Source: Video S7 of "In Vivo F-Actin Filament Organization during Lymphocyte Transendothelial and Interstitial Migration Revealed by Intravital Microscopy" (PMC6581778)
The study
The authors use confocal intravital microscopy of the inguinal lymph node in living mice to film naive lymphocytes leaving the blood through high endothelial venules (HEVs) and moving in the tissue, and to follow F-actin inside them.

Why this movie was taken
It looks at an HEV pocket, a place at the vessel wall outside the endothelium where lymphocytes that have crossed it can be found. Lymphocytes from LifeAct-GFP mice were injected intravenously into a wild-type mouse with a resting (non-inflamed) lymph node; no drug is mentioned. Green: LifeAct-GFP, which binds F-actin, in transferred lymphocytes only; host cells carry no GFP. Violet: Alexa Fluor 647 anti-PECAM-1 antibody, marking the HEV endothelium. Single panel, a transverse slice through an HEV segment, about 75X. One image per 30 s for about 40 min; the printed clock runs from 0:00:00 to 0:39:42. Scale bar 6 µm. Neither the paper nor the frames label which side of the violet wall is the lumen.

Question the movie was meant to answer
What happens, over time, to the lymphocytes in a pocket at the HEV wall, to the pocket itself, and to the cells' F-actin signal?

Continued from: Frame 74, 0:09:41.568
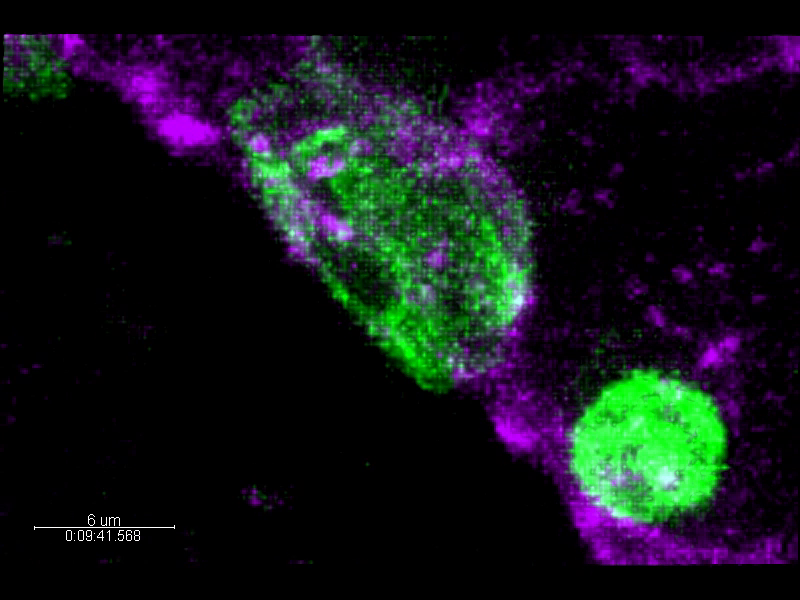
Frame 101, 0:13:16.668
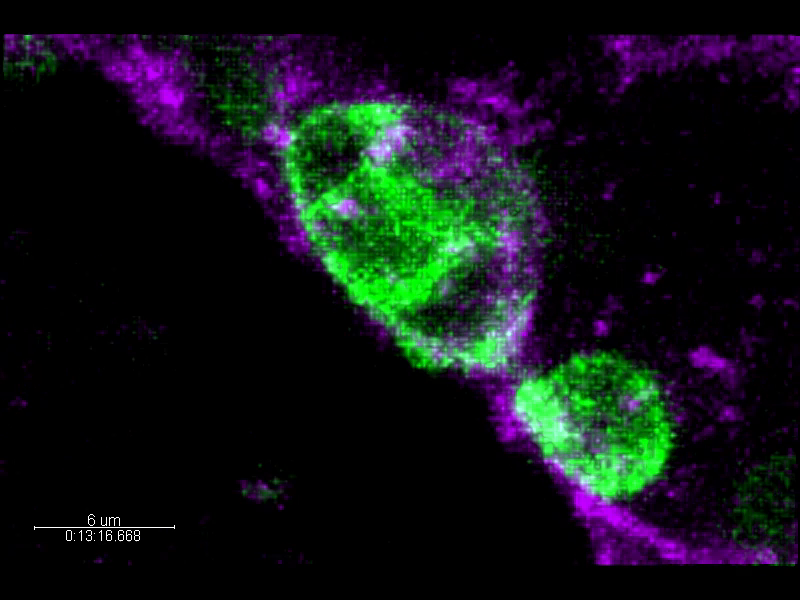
More lymphocytes gather on the wall beside the pocket, and most leave within about three minutes. First a second round profile overlaps the fourth cell. A dimmer one then lies nearest the pocket, giving three overlapping profiles, none with PECAM-1 along its outer face. One cell then moves away along the wall. The pocket's end briefly draws out into an F-actin-dense point against the dim cell (about 12:05), and the dim cell then narrows against the pocket and vanishes, by entering, detaching or leaving the slice. Such rapid turnover, with no PECAM-1 cover, supports this face being the blood side. The remaining cell, no longer identifiable as the fourth, moves about 2.3 µm toward the pocket in the last step (roughly 4 µm/min). Dense LifeAct fills its wall-side leading corner, probably an adhesive protrusion probing the endothelium.

The pocket stays full, and its cells keep repacking: internal F-actin boundaries repeatedly re-form, ending as about three compartments with the densest LifeAct around the middle one. LifeAct across the pocket has risen by nearly a third since 9:41, through brighter residents, more cortical F-actin or both.

Because overlapping cells add up in brightness, the slice probably has depth, so PECAM-1 overlap is weaker evidence of contact than I earlier implied.

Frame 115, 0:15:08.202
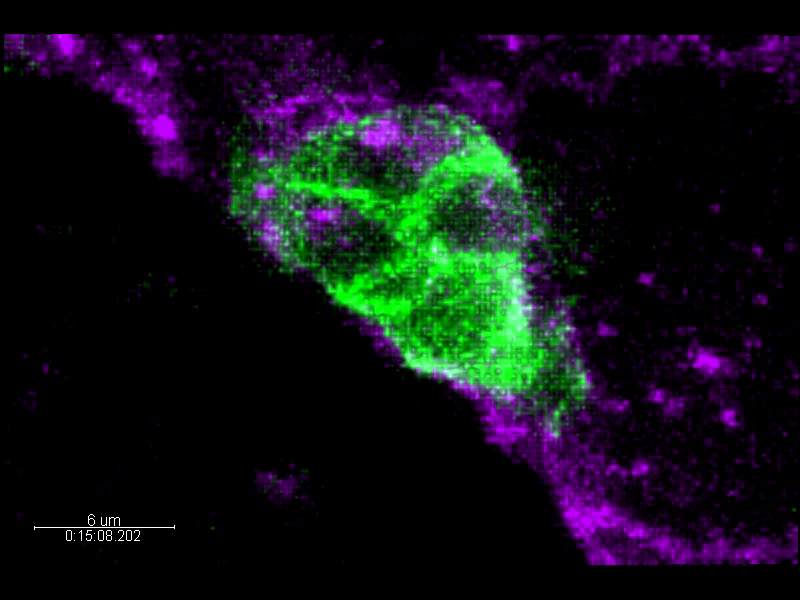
A lymphocyte probably crosses the endothelium into the pocket, in the clearest sign of transmigration so far. The cell beside the pocket first rounds up against it, with PECAM-1 between them but almost none on its outer face, as expected for a cell still on the blood side. About 30 s later PECAM-1 is interrupted at the contact, and a dense F-actin neck joins the cell to newly LifeAct-rich material filling the pocket's end, while the outer body dims.

Within roughly 40 s more the round body is gone. A bright profile fills the pocket's end, and a dim strand 2-3 µm long remains beside it. PECAM-1 now runs along the strand's outer side, so what remains of the cell probably lies beneath the endothelium, not on the blood side. Just over a minute from close contact to cover fits the 1.5 ± 0.9 min reported for T cells crossing HEV endothelium (PMC9715433). Actin assembly and contraction at the neck probably help squeeze the body through.

The pocket broadens, its F-actin boundaries now outline about four compartments, and its mean LifeAct signal is about 2.5 times that at the start, consistent with added cells and denser cortices. Detachment of the round cell as a resident protruded is possible but fits less well. Inward transfer strengthens the case that the outer face is the blood side.

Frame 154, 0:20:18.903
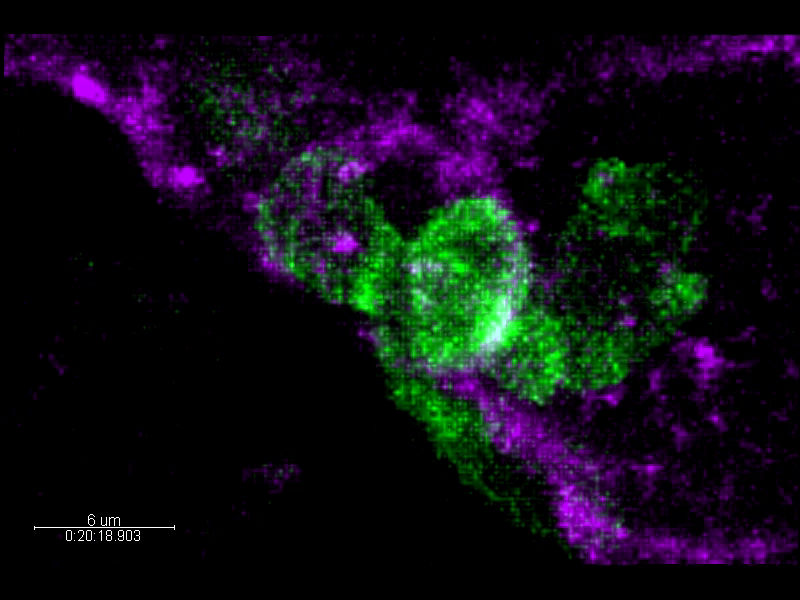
The endothelium closes over a lymphocyte beside the pocket, where the end cell lay at the start. By 15:40 a dim-rimmed cell about 5 µm across replaces the strand; PECAM-1 wraps its outer side almost as strongly as it did the end cell's, and a PECAM-1 line again separates it from the main pocket. This supports the entry, whether this is the crossing cell or a resident displaced by it. The cell elongates along the wall by 16:52. Its PECAM-1 cover then fades, and by 18:43 this side compartment has flattened; where its cell went is unresolved. A large, dim lymphocyte without PECAM-1 on its outer face now lies on the presumed blood side and touches the pocket, with no visible crossing.

Another lymphocyte extends out through the pocket's less covered face. A small LifeAct-rich protrusion appears there at 18:03; within about 72 s its tip advances some 6 µm along the wall (about 5 µm/min), with its densest F-actin at the pocket exit. The streak stays joined to the pocket and separated by PECAM-1 from the blood-side cell. The basement membrane and pericyte sheath, unlabelled here, may confine it to this flattened path.

Only about two clear pocket profiles remain, LifeAct over the pocket falls by about a third, and a dark space opens beneath a PECAM-1 arch, so the pocket has partly emptied without its cover collapsing.

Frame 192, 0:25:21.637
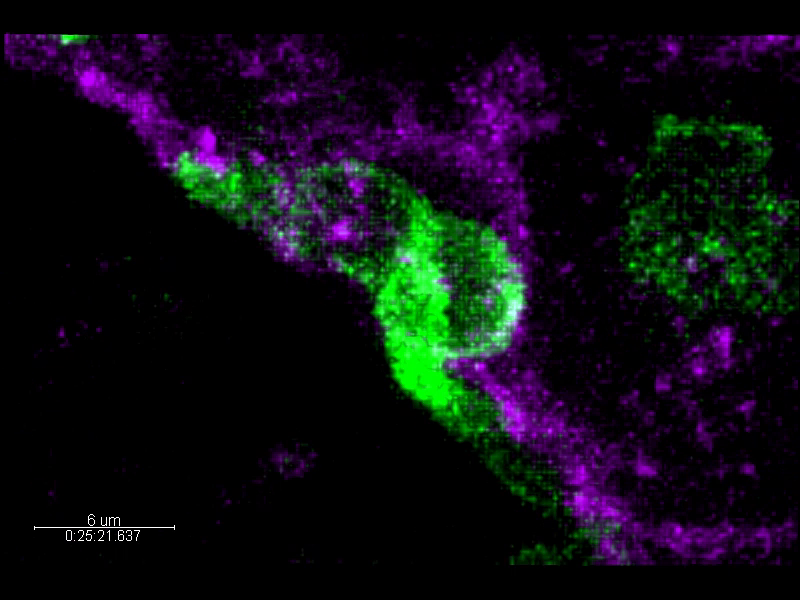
The pocket is thinning out, with lymphocytes drawn toward the earlier exit. Its brighter end first swells with two F-actin-bounded compartments and fills the dark space beneath the PECAM-1 arch. Within about 48 s it is reduced to one round, thin-rimmed cell about 6 µm across, and the space reopens. A resident has probably left or shifted out of the slice, while the endothelial cover stays raised.

LifeAct at the exit flares, fades, then builds into a dense band about 9 µm long along the round cell's less covered face, continuous with the streak beneath the wall. This is probably a second cell elongating and contracting toward the exit, though overlapping cortices could add brightness. At about 24:42 the streak itself divides into two lobes, one at the exit and one farther along the wall, so more than one cell may share the path beneath the endothelium. The far lobe then dims.

The dim resident extends an F-actin-rich protrusion about 5 µm the opposite way, suggesting no fixed exit direction. The blood-side profile, earlier touching the pocket, withdraws about 4-5 µm without visible crossing.

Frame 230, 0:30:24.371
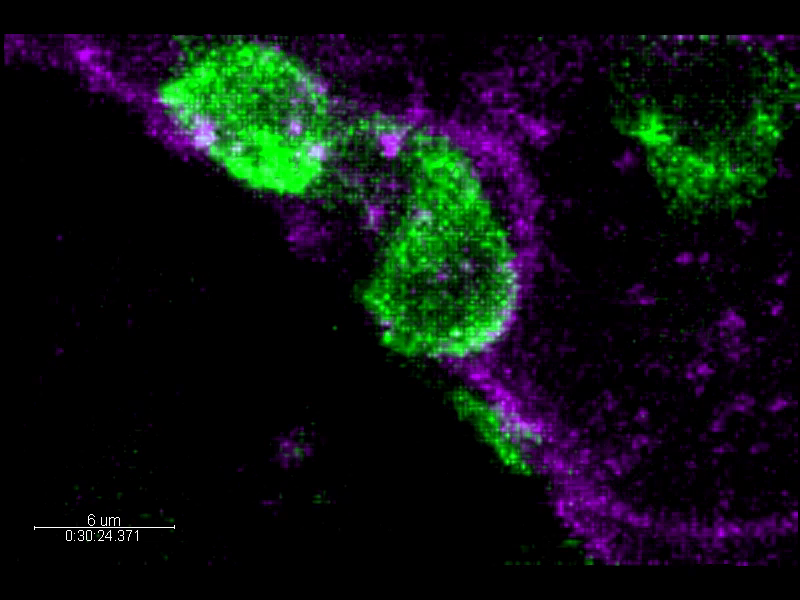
The pocket is being resupplied from along the wall while its residents mostly stay. A LifeAct-rich lymphocyte advances about 9 µm toward the pocket in some 4 min (average about 2 µm/min) before slowing against the dim resident. Its densest F-actin stays mainly at the front, probably a protrusion pushing along the endothelium. PECAM-1 is sparse where it meets the resident, so it may be joining the pocket, although overlap through the slice could look the same. The dim resident's opposite protrusion vanishes as the newcomer reaches that place.

At the other end, the dense actin band shifts into the pocket beside the round cell within about 48 s, so contraction toward the exit now looks wrong; an aborted exit fits better. Beyond the exit, one lymphocyte may nevertheless have left. At 26:33 the far end of the streak is continuous with a broad, dim LifeAct profile on the PECAM-1-free side; by 27:05 this profile is separate, by 27:45 it is round, and by 28:17 it has gone from view. The streak meanwhile thins to almost nothing by about 29:00. A cell freeing itself into the tissue would look like this, but so would a passing tissue cell while the streak withdrew into the pocket.

A 4-5 µm sliver then brightens beneath the wall, about 2 µm from the pocket. PECAM-1 still arches closely over the residents.

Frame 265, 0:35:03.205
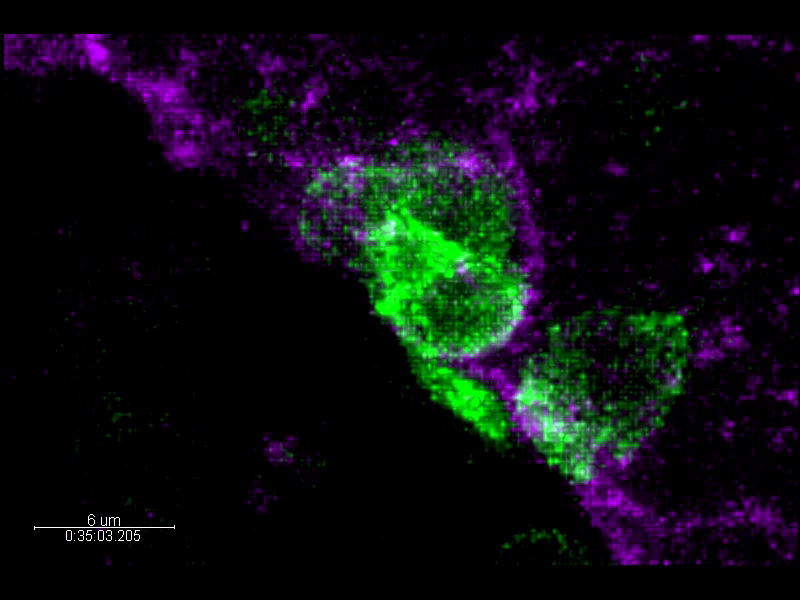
The pocket admits the lymphocyte that came along the wall. In about 4.5 min it advances some 8 µm (just under 2 µm/min) until a dimming profile lies beneath the PECAM-1 arch. The dim resident ahead first becomes a distinct round compartment between the newcomer and the round cell, then vanishes. By 34:55 a dim, rimmed compartment lies on the opposite side, behind the profile under the arch, so the two cells may have slid past each other, though their identities are uncertain. The pocket has therefore exchanged or repacked cells rather than clearly gained one.

The round resident stays. Dense F-actin builds where it meets its neighbours, first as a band, then a neck to the newcomer, and finally a wedge about 4 µm long. This may be a protrusion squeezing between cells or overlapping cortices. A pointed protrusion on its less covered face extends and retracts without exit.

The sliver beneath the wall moves back about 2 µm, rejoins the pocket and brightens, so this piece had not clearly left.

On the presumed blood side, a lymphocyte without PECAM-1 on its outer face moves to the endothelium beside the pocket, covering about 7.5 µm in some 70 s (roughly 6 µm/min). LifeAct becomes denser at its PECAM-1 contact, consistent with adhesion, but no crossing is visible.

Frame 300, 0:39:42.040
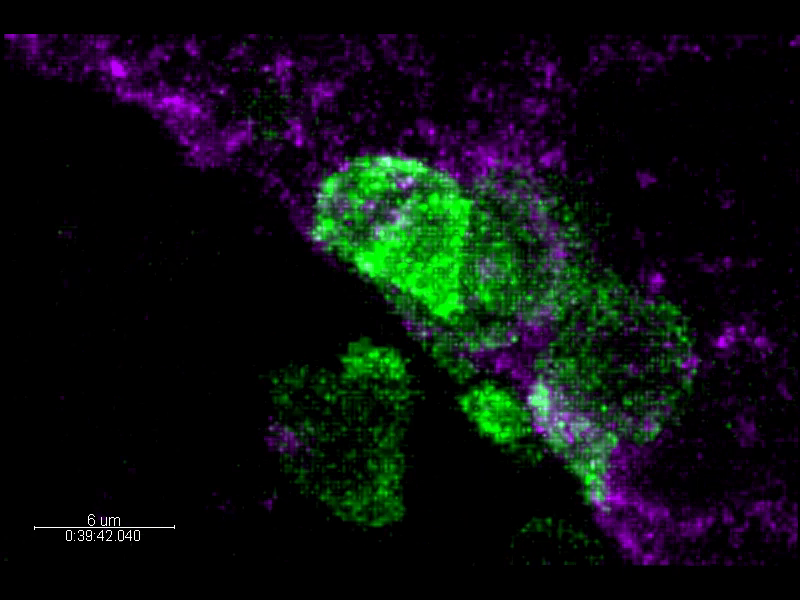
The pocket stays filled to the end, its lymphocytes rearranging rather than emptying out together. The round resident swells to nearly 7 µm and pushes up under the PECAM-1 arch. In the last 70 s or so the LifeAct-rich profile shifts 2-3 µm toward the pocket's other end, and a dim cell appears in its place. The residents probably slid past each other, though a slice change could contribute. Dense F-actin along the straight trailing contact may be a contracting cortex.

On the less covered, PECAM-1-free side, a lymphocyte approaches from along the wall at about 2-3 µm/min, touches the sliver, then moves on, away from the wall. Migrating for minutes without PECAM-1 contact, where blood flow should sweep a cell away, supports this side being tissue.

The sliver shortens and separates again by about 1 µm once the passing cell has gone, so its rejoining was not lasting; its completed exit remains unproven. The blood-side cell stays against the endothelium. PECAM-1 becomes patchy between it and the pocket in the final image, more than the nearby wall fades, but no part of the cell demonstrably crosses.

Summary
A high endothelial venule lets naive lymphocytes leave the blood for the lymph node; other work shows that they then crawl in a narrow space between the endothelium and its sheath before entering the tissue (PMC9715433). Here, about three lymphocytes lie packed under curved PECAM-1 at the start. From about 1:20 a round, F-actin-rich fourth cell, with little PECAM-1 on its outer face, moves along the wall in bursts of up to about 6 µm/min and separates from the pocket by 7:50. The end cell extends and withdraws a wedge (3:03 to 6:06), then disappears with its PECAM-1 outline by about 7:20. The remaining residents keep exchanging contacts. Around 14:28 to 15:40 a cell on the presumed blood side probably crosses: PECAM-1 opens at its contact with the pocket, the cell loses its round outer body, and PECAM-1 then covers a cell in the same place. From 18:03 another cell extends beneath the endothelium, and the pocket partly empties. The streak it forms nearly vanishes by about 29:00, after a LifeAct profile parts from its tip, so an exit is possible but unproven. A lymphocyte arriving along the wall lies beneath the PECAM-1 arch by 35:03. At 39:42 the pocket still holds cells, while others occupy the presumed blood and tissue sides.

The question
The movie answers this partly. The pocket stays occupied throughout, while its cells shift, repack and probably turn over: one entry is probable and one exit possible. The pocket itself is remodelled. A PECAM-1-covered side compartment flattens by about 7:20, re-forms by 15:40 and flattens again by 18:43, while the main arch bulges, partly empties and refills. F-actin redistributes from one image to the next between rims, contacts and protrusions. Mean LifeAct over the pocket also rises about 2.5-fold from the start to 15:08, then falls by about a third as cells leave the plane or the pocket near 19:30; cell number, reporter level and F-actin density cannot be separated. Residence times cannot be read, because cells leave the slice and lose their identities. The blood and tissue sides are inferred, chiefly from where PECAM-1 covers the cells. Each acquisition is repeated for four or five frames throughout, about 36 s apart on the clock, and PECAM-1 fades by about half.

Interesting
1. Residents may remain mobile while confined. Their boundaries re-form repeatedly without a mass exit, which could mean that the basement membrane and pericyte sheath limit departure. In other lymph nodes T cells stay some 20 min in this space, crawling while they search for sparse exit sites (PMC9715433). I am fairly sure of the motion, but not of its cause. Laminin and pericyte labels with fast volumetric imaging would show whether cells leave at gaps.

2. Protrusions often fail. The end cell's wedge at 3:03 thins, regrows and withdraws by 6:06, and a point on the less covered face retracts before 35:03. Cells may be testing exits. My confidence is moderate, as slice shifts can mimic retraction. Tracking sparsely labelled cells in 3D, with and without Arp2/3 or myosin II inhibition in the transferred cells, would test this.

3. The same place beside the pocket holds a PECAM-1-covered cell at 0:00 and again at 15:40, flat endothelium in between, and blood-side cells pausing over it. The endothelium there may be a preferred crossing site. My confidence is moderate for the re-covering and low for a lasting site. Longer volumetric imaging that maps every crossing would show whether entries repeat there more than chance predicts.

